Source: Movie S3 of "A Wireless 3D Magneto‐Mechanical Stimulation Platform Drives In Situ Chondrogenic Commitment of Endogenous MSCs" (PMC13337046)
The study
The authors make magnetic iron oxide nanoparticle clusters ("nanomotors", about 180 nm across, coated with polydopamine and the stem-cell-binding peptide E7). Rat bone marrow mesenchymal stem cells (BMSCs) take them up, and external magnetic fields are applied to exert mechanical forces inside the cells. Two fields are compared: a 2D field rotating in the x-y plane, and a 3D field that also varies along z.

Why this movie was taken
It is the 2D-field half of a pair filmed in living cells; a companion movie uses the 3D field. The label reads "2D MF" (magnetic field; 20 mT, 1 Hz). Cultured BMSCs that have taken up nanomotors are shown in a single greyscale view that looks like transmitted light; the paper says confocal microscopy was used. No fluorescent marker is visible. The caption places the nanomotors in lysosomes. A yellow arrow points to a dark spot in the central elongated cell; what it marks is not stated, but presumably nanomotors. Scale bar 10 µm. 451 frames; frame interval and total duration are not given.

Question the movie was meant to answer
How, if at all, do nanomotors inside the cell move under the 2D field?

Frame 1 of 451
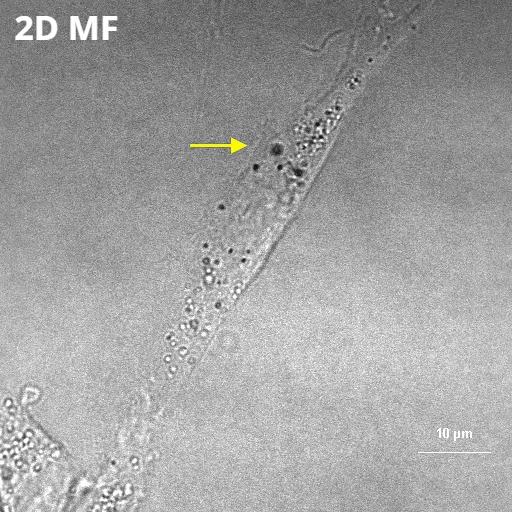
Bone marrow stromal cells spread on a surface as long, contractile spindles, and this one stretches between thin processes with organelles packed along its length. The cell takes up particles by endocytosis and sends them to lysosomes, which dynein and kinesin normally carry along microtubules in stop-and-go runs through a crowded, elastic cytoplasm. The nanomotors, which the caption places in lysosomes, give the experimenters a magnetic handle on that compartment. A rotating in-plane field should mainly twist a magnetic cluster; dragging it through the cell would need a field gradient or a surface to roll against. The test is whether cargo turns or circles at the field's 1 Hz rhythm, or only jitters and travels as lysosomes do unaided.

At the start the cell is spread and intact, with a smooth, taut edge along one side. The arrowed dark body is about 2 µm across, far larger than one 180 nm nanomotor, so it is probably a lysosome holding many. Smaller dark spots scattered through the cell body may be similar cargo, while the bright-centred granules are probably lipid droplets or other vesicles; focus can make these look dark too, so darkness alone does not prove iron. The smoother mid-region may hold the nucleus. One frame cannot show motion.

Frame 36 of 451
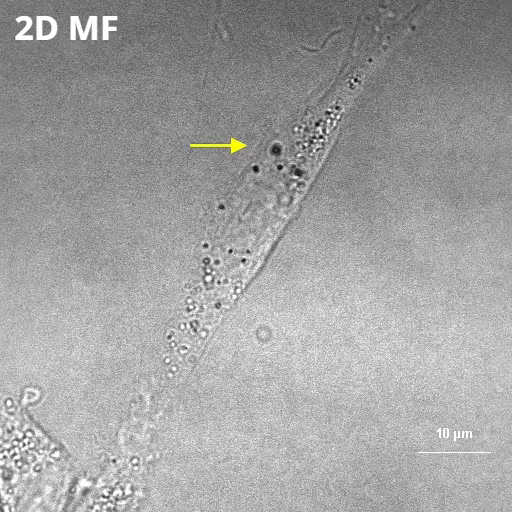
The field is turning the nanomotor cargo where it sits. The arrowed body is slightly elongated, and its long axis advances by about 48° per frame in one sense, about 4.6 full turns by now, or one every 7.6 frames. Such steady rhythm is not what motors or thermal jostling produce; it is what a rotating field does to an elongated magnetic cluster, which follows the field as a compass needle would. In macrophages, nanomotors assembled in lysosomes were also seen rotating under a 1 Hz field (PMC12909937). If each turn here matches the 1 Hz cycle, the film runs at about 7.6 frames per second.

Turning does not carry the body: its centre stays within about 0.1 µm. The fainter partner of the compact neighbour, the isolated spot beside the arrowed body and some granules lower in the cell rock or circle by under about 0.2 µm at the same rhythm, so they are probably magnetic too. Equally dark spots farther down the cell do not, so darkness is a poor guide to iron. The isolated spot also creeps about 0.2 µm toward the lower end.

Outside the cell, a ring-like particle wanders about 5 µm and sharpens as it changes height, with no turning yet detectable.

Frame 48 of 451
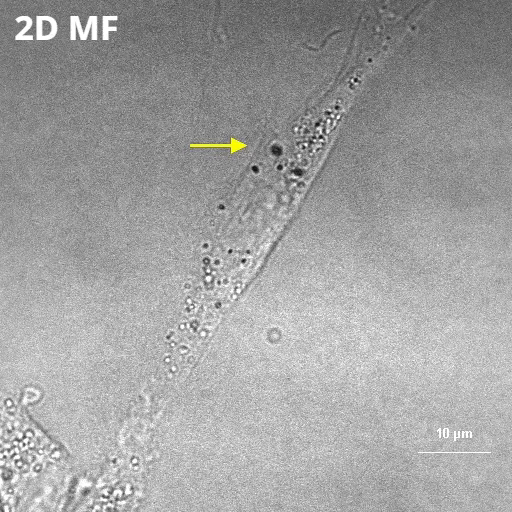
The cargo keeps turning in step with the field. The arrowed body makes about 1.6 more turns with the same timing, while its centre holds still, so the torque is being spent on rotation and on shearing whatever lies around the cluster. The cluster may spin inside the fluid lumen of its lysosome, or the whole lysosome may turn within its cytoskeletal cage; transmitted light cannot separate these.

The dark pair beside the arrowed body now looks like a single elongated body. The fainter partner swings at the field's rhythm, so the pair merges and separates within each cycle, and this frame catches it joined. This is neither fusion nor a lasting rearrangement. Separate dark spots farther down the cell keep their places and do not beat, as expected for organelles without much iron.

Outside the cell, the ring-like particle wanders roughly 1.5-2 µm with changes of direction, as a freely diffusing body would. The cytoplasm denies the lysosomes that freedom to travel but evidently not the freedom to turn.

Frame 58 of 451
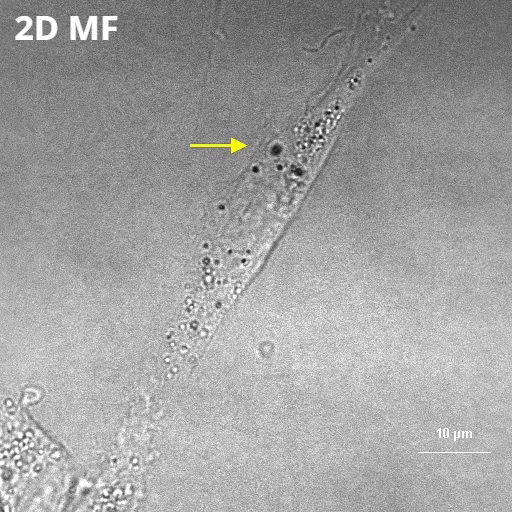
The arrowed nanomotor body keeps spinning on the spot, about 1.3 turns with its timing unchanged, and its centre ends where it began. Holding a fixed timing relative to a regular cycle, rather than slipping back and forth, means the magnetic torque is large enough to overcome the drag on this cluster at this speed.

The nearby dark pair is lobed again. This is the partner swinging back within the field cycle rather than two lysosomes separating, so merging is ruled out as a lasting event. The isolated dark spots hold their spacing, and pale granules toward the lower end shift locally without a shared direction.

The free particle outside moves about 2 µm, mostly parallel to the cell and toward its lower end. Its outline now also turns at the cargo's rhythm and in the same sense, although the signal is modest. It is therefore probably a nanomotor aggregate that was not taken up: the field turns it, and diffusion moves it about. Nearby intracellular cargo turns without wandering, which points to confinement by the cytoplasm.

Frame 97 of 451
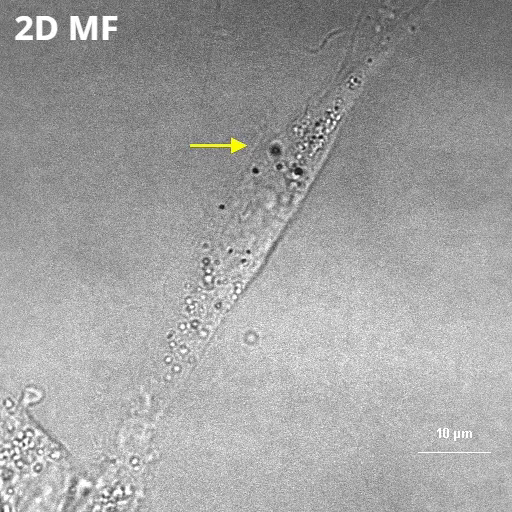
The field drives the cargo through about five more turns while the cell holds it in place. The arrowed body stays locked to the rhythm, and its centre shifts by only about 0.1 µm, so many cycles of torque have not rolled it along anything. A uniform rotating field has no net pull, and the cluster apparently finds no surface to roll against.

The dark pair near it now shows a compact body beside a fainter partner, another point in the partner's field-paced swing. A slower motion is superimposed: the isolated spot beside the arrowed body, which also beats with the field, creeps another 0.2 µm or so toward the lower end. Motor activity or relaxation of its surroundings could cause this, because it is one-way whereas the field is cyclic. Isolated spots farther down neither creep nor beat.

The free particle outside moves about 2.5 µm net toward the cell, doubling back on the way, and its outline turns with the field clearly. Rotation follows the field while its path stays irregular, so diffusion explains the travel.

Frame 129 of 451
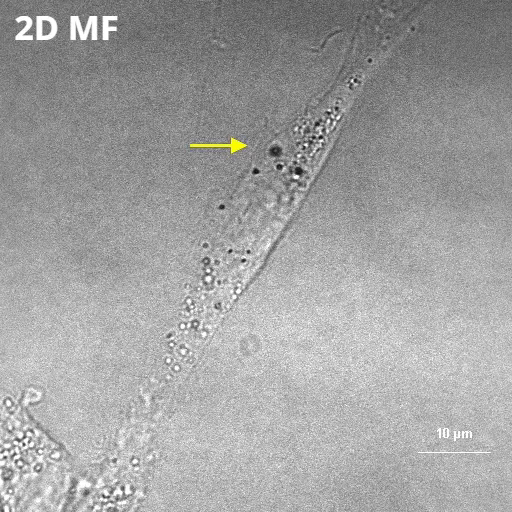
The nanomotor cargo goes on turning in place, another 4.2 turns for the arrowed body with no change in timing or sense. The cell lets it turn but not travel: its centre shifts by about 0.1 µm and the isolated dark spots down the cell by less. The isolated spot beside it slows its creep but still rocks with the field, as does a dark granule near the lower end, which sways by roughly 0.1 µm. Bodies tens of micrometres apart share the same rhythm, while the cell edge and other organelles do not move with it. The stage and focus are therefore not the source; the field acts on particular organelles directly.

The compact neighbour stays put while its fainter partner keeps swinging, so its varying outline is a repeated cycle. Granules toward the lower end otherwise shift only slightly.

The free particle outside hovers, then moves about 1 µm roughly parallel to the cell. Its ring widens and fades while intracellular spots stay sharp, so it has probably changed height.

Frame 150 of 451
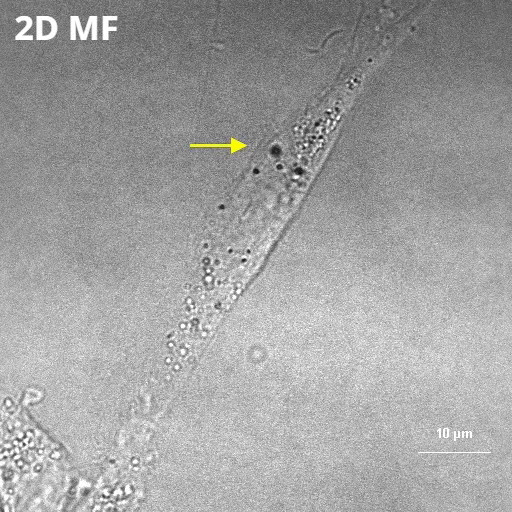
The field turns the arrowed body through nearly three more cycles, and the cell again keeps it from going anywhere: its centre shifts by less than 0.1 µm. In each turn its denser side passes round the body, so how dark and how elongated it looks in any one frame depends partly on the moment of the cycle. The denser look here need not mean a lasting change in the lysosome. A slight focus shift may add to it, since the thin margin beside it and the upper process also change texture.

The compact neighbour's partner, the isolated spot beside the arrowed body and granules lower in the cell keep their field-paced motion. Isolated spots farther down stay quiet. Ordinary organelle traffic remains limited, with no long motor-driven run.

The free particle outside first drifts slightly toward the cell, then moves roughly 2 µm away, reversing its earlier approach. This still looks like diffusion. Its ring is broad and pale, and its turning is harder to follow.

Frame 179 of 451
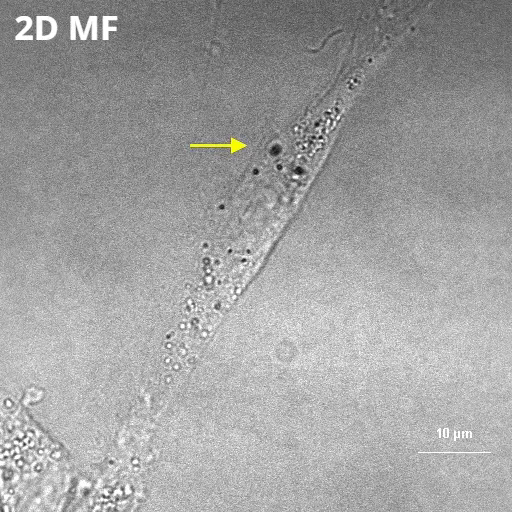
The cargo keeps its field-driven spin without transport. The arrowed body makes about 3.8 turns and its centre moves less than 0.1 µm. Turning in step with a 1 Hz field, if that is the rhythm, is notable: micron-long magnetic wires lying bare in fibroblast cytoplasm followed a rotating field smoothly only below about 0.01-1 rad/s, and slipped into back-and-forth oscillation above it (PMC4728338), whereas 1 Hz is about 6 rad/s. This cluster probably meets less drag or carries more torque. Sitting in a lysosome's fluid lumen rather than in cytoplasm is one possible reason.

Finer lines appear in the upper process and the arrowed body's rim looks paler, probably a focus change. No lysosome makes a long run, and granules toward the lower end change mainly in brightness.

The free particle outside moves about 4 µm farther from the cell with small sideways reversals, and its ring fades as it changes height. One persistent stretch like this is within what diffusion produces; flow is possible but not required.

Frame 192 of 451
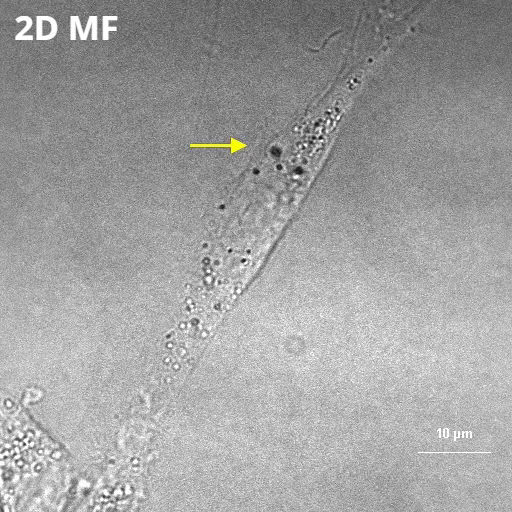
The arrowed body continues to turn with the field, about 1.7 turns in this short interval, and it has not jumped. Its slightly elongated, lopsided outline rotates, so two frames taken at different points of the cycle can suggest a displacement of a few tenths of a micrometre. Averaged over whole turns, its centre moves only about 0.1 µm toward the dark spots below it. That is small enough for the lysosome settling within its cytoskeletal cage or for a slight change of focus.

The isolated spot beside it and the spots farther down the cell hold position, and the compact neighbour's partner keeps swinging. Torque acts on several bodies together, but no pull moves the population in a common direction.

The free particle outside moves only about 1.5 µm net, mostly parallel to the cell, with repeated reversals. Its earlier outward run has not continued, as expected of diffusion rather than steady flow. It is blurred here, and its own turning cannot be resolved.

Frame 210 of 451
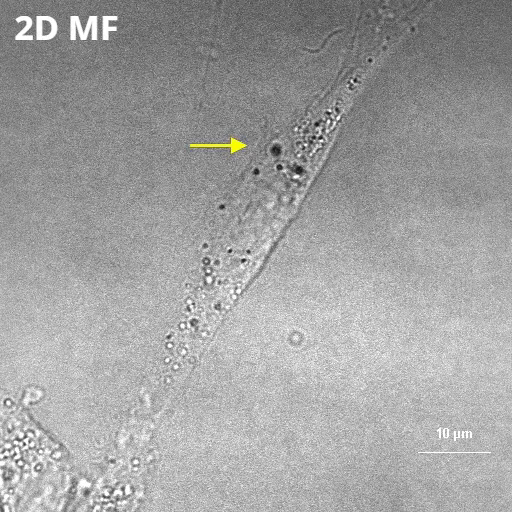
The arrowed body makes about 2.4 more turns, locked to the same rhythm. Averaged over whole turns, its centre moves by about 0.15 µm, largely undoing its small approach to the spots below. It therefore wanders slightly within its cage while spinning, as an elastic surrounding and local fluctuations would allow, and no circling path adds up to travel.

The compact neighbour's partner keeps swinging with the field, while the isolated spots and the granules toward the lower end keep their arrangement. The cell gives each body room to turn or rock but returns or holds its centre, which is what a mesh larger in stiffness than the field's sideways push would do.

The free particle outside wanders about 1 µm net with sideways reversals of about 0.5-1 µm. Its ring tightens and sharpens as it changes height, and its outline again turns with the field. The sideways wandering is mostly diffusion, although its turning could add a small wobble of about 0.1 µm.

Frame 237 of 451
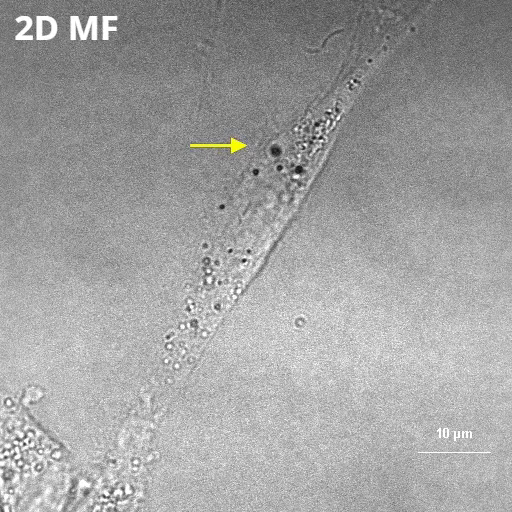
The nanomotor cargo is turned through another 3.6 cycles, and the arrowed body shows it clearly: its long axis passes round steadily while its centre stays within about 0.1 µm. A body that turned only part way and sprang back would show an elastic tether; this one keeps going in the same sense, so nothing visible is winding up to stop it.

The neighbouring body looks more compact at the end because its partner is caught at one point of its field-paced swing. A tilt or focus change is no longer needed to explain it. Dark granules toward the lower end rock with the same rhythm, while other granules only jostle locally.

The free particle outside moves about 2.3 µm net, mostly parallel to the cell, and its ring shrinks to a dark spot and partly reopens as it changes height. It turns in step with the field as the cargo does. Being outside any lysosome, it shows that the rhythm is the field's and not something the cell generates.

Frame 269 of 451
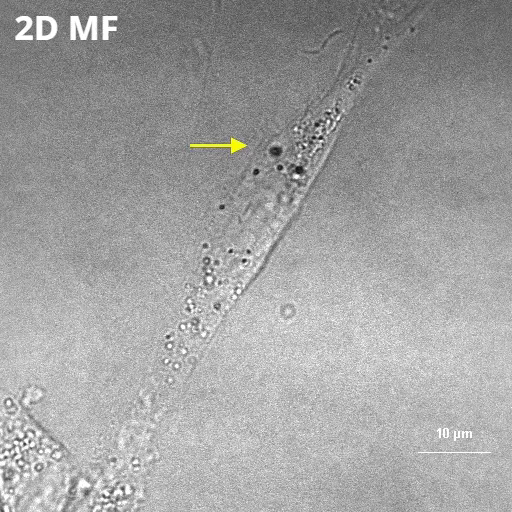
The field keeps the arrowed body spinning, about 4.2 turns, with its elongation especially easy to follow. Its centre shifts by about 0.15 µm, so rotation still does not become travel. The compact neighbour again shows its fainter partner, which is the other extreme of that partner's repeating swing.

A dark granule toward the lower end loses its distinct outline and blends with the granules around it, while others nearby stay sharp. Its contrast carries a small ripple at the field's rhythm, so it may contain some iron, but most of the fading is slower. It has probably tilted, changed height or been jostled by ordinary cytoplasmic activity.

The free particle outside moves parallel to the cell, hovers and doubles back, then turns toward the cell, ending about 2.3 µm away, while its outline keeps turning with the field. The turning is regular and the path is not: the field sets its orientation, and diffusion sets where it goes.

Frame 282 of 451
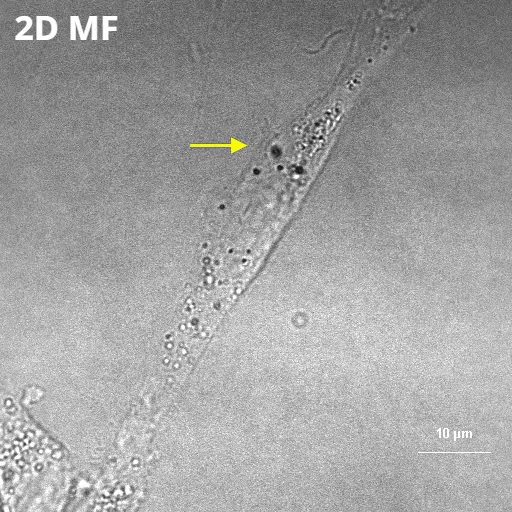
The arrowed body turns about 1.7 more times with the field, and its centre scarcely moves. Its neighbours and the isolated spots down the cell keep their positions, so each cycle of torque ends with the cargo where it started. For the lysosome, this means repeated shear from within rather than displacement; in macrophages such rotation has been linked to reversible leakiness of the lysosomal membrane (PMC12909937), but nothing in this film reports membrane integrity.

The granule toward the lower end that had blended into its surroundings is distinct again in nearly the same place. That reversal fits a small height change rather than displacement, with only a minor ripple at the field's rhythm.

The free particle outside hovers within about 0.5 µm, then moves about 2 µm away from the cell, undoing its last approach. Diffusion suffices for this, and the contrast with the cargo remains: the body outside turns and wanders, whereas the bodies inside turn and stay.

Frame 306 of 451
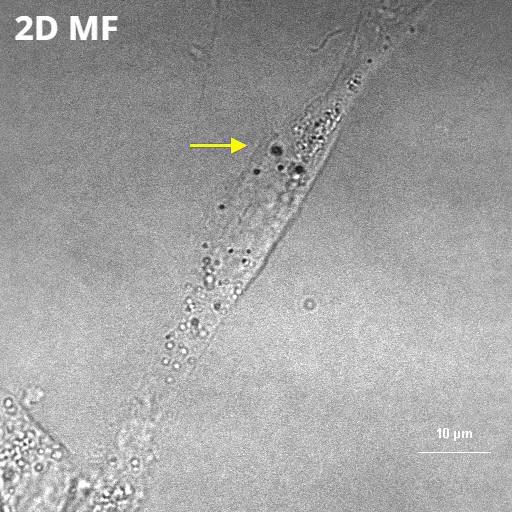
The arrowed body goes through about 3.2 more turns in step with the field, while its centre shifts by a little over 0.1 µm. The dark granule near the lower end keeps swaying by roughly 0.1 µm, and the compact neighbour's partner keeps swinging. Bodies that respond differ in how they move: the arrowed one spins, others circle slightly or rock along one direction. Shape, iron load and how tightly each lysosome is held probably decide which.

The paler rim on the arrowed body and the fibre now visible outside the upper cell point to a focus change. The curled filament near the upper process looks shorter; it has no field rhythm, so it probably flexes or changes height by itself.

The free particle outside doubles back before two larger moves along the cell, ending about 2.5 µm away, and its ring contracts and reopens as it changes height. Its outline turns at the cargo's rhythm, but its reversals in position do not follow that rhythm and fit diffusion.

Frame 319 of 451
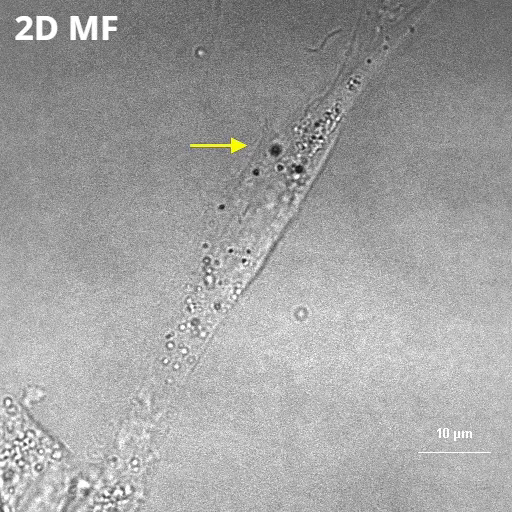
The field continues to spin the arrowed body, about 1.7 turns, with its centre held within about 0.1 µm. The compact neighbour and the isolated dark spots down the cell also keep their places. The cell's lower margin sharpens while the fibre outside the upper cell fades, so focus explains the clearer pale rims on the arrowed body and the small spot below it; the turning is seen separately, in the steady advance of the body's long axis.

The free particle outside approaches the cell by under 1 µm, largely doubles back, then moves along the cell, ending about 1.5 µm away while its outline turns with the field.

On the opposite side of the cell, a faint elongated body becomes a compact ring with little net travel. It has probably tumbled or changed height. Unlike the other free particle, it shows no regular turning, so it is probably non-magnetic debris or a vesicle.

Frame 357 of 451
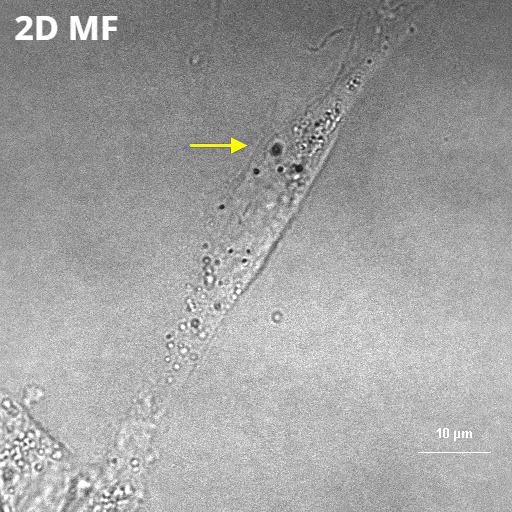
The arrowed body turns about five more times, still on the field's rhythm, but its elongation is less pronounced and the rotation harder to follow. The cluster may be tilting out of the focal plane, or changing shape within its lysosome; a small focus change is also possible. Its centre stays within about 0.1 µm.

The small body below it moves on its own by about 0.3 µm toward the lower end and becomes a solid dark spot. It hardly beats with the field, and the shift is one-way, so a motor nudge or relaxation of the cytoplasm is likelier than magnetic drive. A few pale granules toward the lower end shift in their own directions, as local jostling would do, while a dark granule there still sways with the field.

The free particle outside moves about 3.5 µm, mostly toward the cell, while clearly turning with the field. The ring on the cell's opposite side wanders about 2 µm before partly doubling back, without regular turning, so it is not held in place.

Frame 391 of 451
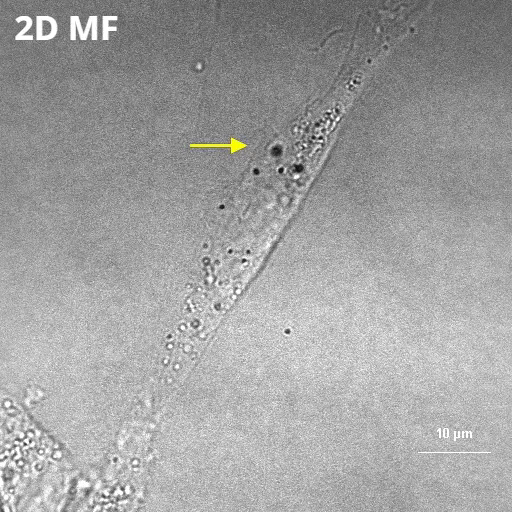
The arrowed body keeps turning with the field, about 4.5 turns, with the same timing but a still weaker elongation. Its centre ends within about 0.15 µm of where it began. The magnetic torque is therefore still acting; what has weakened is how far from round the body looks in this plane, not its link to the field. The small body below it creeps on toward the lower end by about 0.15 µm, while the isolated spots farther down neither creep nor beat. The granule near the lower end and one in the packed region toward the upper process still rock with the field.

The free particle outside moves mostly away from the cell, then doubles back along it to end about 2.5 µm from its start. Its one rough loop takes many field cycles, so it belongs to the random walk; the field-driven part is the turning of its outline. Its ring collapses to a dark spot at the end as it changes height, while the particle on the opposite side turns bright-centred at a different height.

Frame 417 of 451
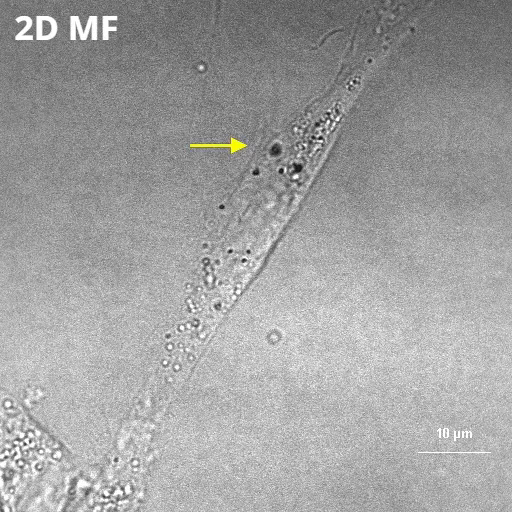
The arrowed body turns about 3.4 more times in step with the field, its centre moving by about 0.2 µm without any circling path that carries it away. It is still less elongated than earlier, but its timing has not slipped.

The compact neighbour below it has a more irregular outline. Its dense part is joined by the partner at some moments of the cycle and partly separated at others, so much of this outline is the field-paced swing. A slower rearrangement of the pair, or a small focus change, adds to it, because the two now sit closer together through most of each cycle. The small body near them continues its slow creep of about 0.1 µm toward the lower end.

The free particle outside hovers, moves briefly sideways, then ends about 2 µm away, while its dark spot opens into a widening ring as it changes height. Its rough loop has not repeated, which favours diffusion for its path, yet its outline goes on turning with the field.

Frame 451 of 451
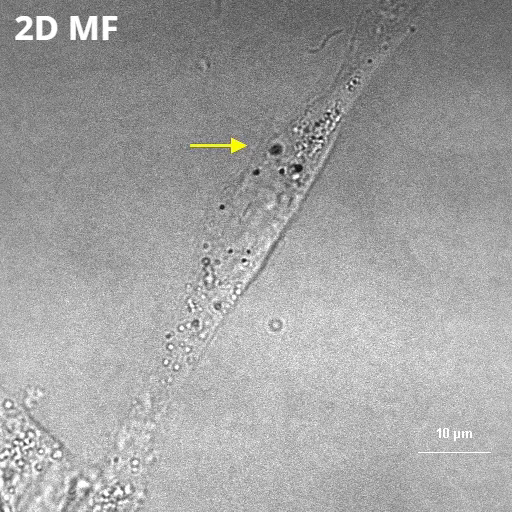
The cell ends the recording with its nanomotor cargo still turning and still in place. The arrowed body adds about 4.5 turns, with its centre within about 0.1 µm, bringing the total to roughly 60 with little change in timing. If each turn is one 1 Hz field cycle, the film lasts about a minute. The small body below it creeps another 0.15 µm or so.

The lower arm of the curled filament, faint at the start of this interval, reappears and restores the S-shape it had at the outset. It shows no field rhythm, so this is flexing or a change of height.

The free particle outside moves along the cell with one partial retreat, ending about 1.7 µm away, and turns with the field.

Overall, the 2D field rotates cargo without transporting it. A uniform rotating field applies torque rather than pull, and the cytoplasm holds each lysosome's centre while the cluster spins, either in the lumen or with its lysosome. Motion along z is not resolved, and the film does not report what the turning does to the lysosomal membrane.

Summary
BMSCs take up particles by endocytosis and hold them in lysosomes, which the cytoskeleton confines. A uniform rotating field twists magnetic cargo without pulling it. From frame 1 to 451 the cell stays spread and intact, and the arrowed body, probably a lysosome packed with nanomotors, spins on the spot. Its long axis advances steadily in one sense, one turn every 7.6 frames, about 60 turns in all with little change in timing, while its centre stays within about 0.3 µm of its start. About ten bodies in the cell share the rhythm, including the compact neighbour's fainter partner, which swings and so makes the pair look merged or lobed by turns, the isolated spot beside the arrowed body, and granules farther down. They rock or circle by under about 0.2 µm. Equally dark spots elsewhere, the cell edge and a neighbouring cell do not beat, so stage or focus vibration is not the cause.

Slower, one-way shifts lie on top. The isolated spot creeps about 0.5 µm by frame 129 and then nearly stops, the small body below the arrowed one about 0.6 µm between frames 319 and 451, and the compact neighbour about 0.6 µm the opposite way over the movie. A free particle outside diffuses up to about 12 µm from its start by frame 306 and partly returns, and its outline also turns with the field.

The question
Under the 2D field, the nanomotors inside the cell rotate in place, or rock, in step with a regular cycle, and are not transported. The companion 3D movie repeats with the same 7.6-frame period, so the cycle is most likely the field's 1 Hz. That would put the film at about 7.6 frames per second and one minute long, but no clock is shown. Rotation inside lysosomes under a 1 Hz rotating field has been seen with other nanomotors in macrophages (PMC12909937). The movie cannot say whether the cluster spins inside the lysosome or the lysosome turns with it, does not resolve motion along z, and has no field-off period. The apparent sense of rotation also assumes the camera was fast enough to follow it.

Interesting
First, only some bodies respond, and darkness does not predict which. Iron load, cluster shape or tightness of confinement could decide. The difference is certain, the cause is not. Staining iron and lysosomes in the same cell after filming would test it.

Second, the arrowed body keeps up with the field. Bare magnetic wires a few micrometres long in cytoplasm followed a rotating field only below about 0.01-1 rad/s (PMC4728338), and 1 Hz is about 6 rad/s. The cluster may spin in a fluid lumen, or simply carry more torque for its size. I have moderate confidence in the first. Raising the frequency until it slips, with the lysosomal membrane labelled, would separate them.

Third, after about frame 319 the arrowed body's elongation weakens by about a third while its timing holds. The cluster may tilt or rearrange, or focus may shift; I have low confidence in any one. Filming in z, with a galectin reporter for membrane damage, would show whether this matters to the lysosome.

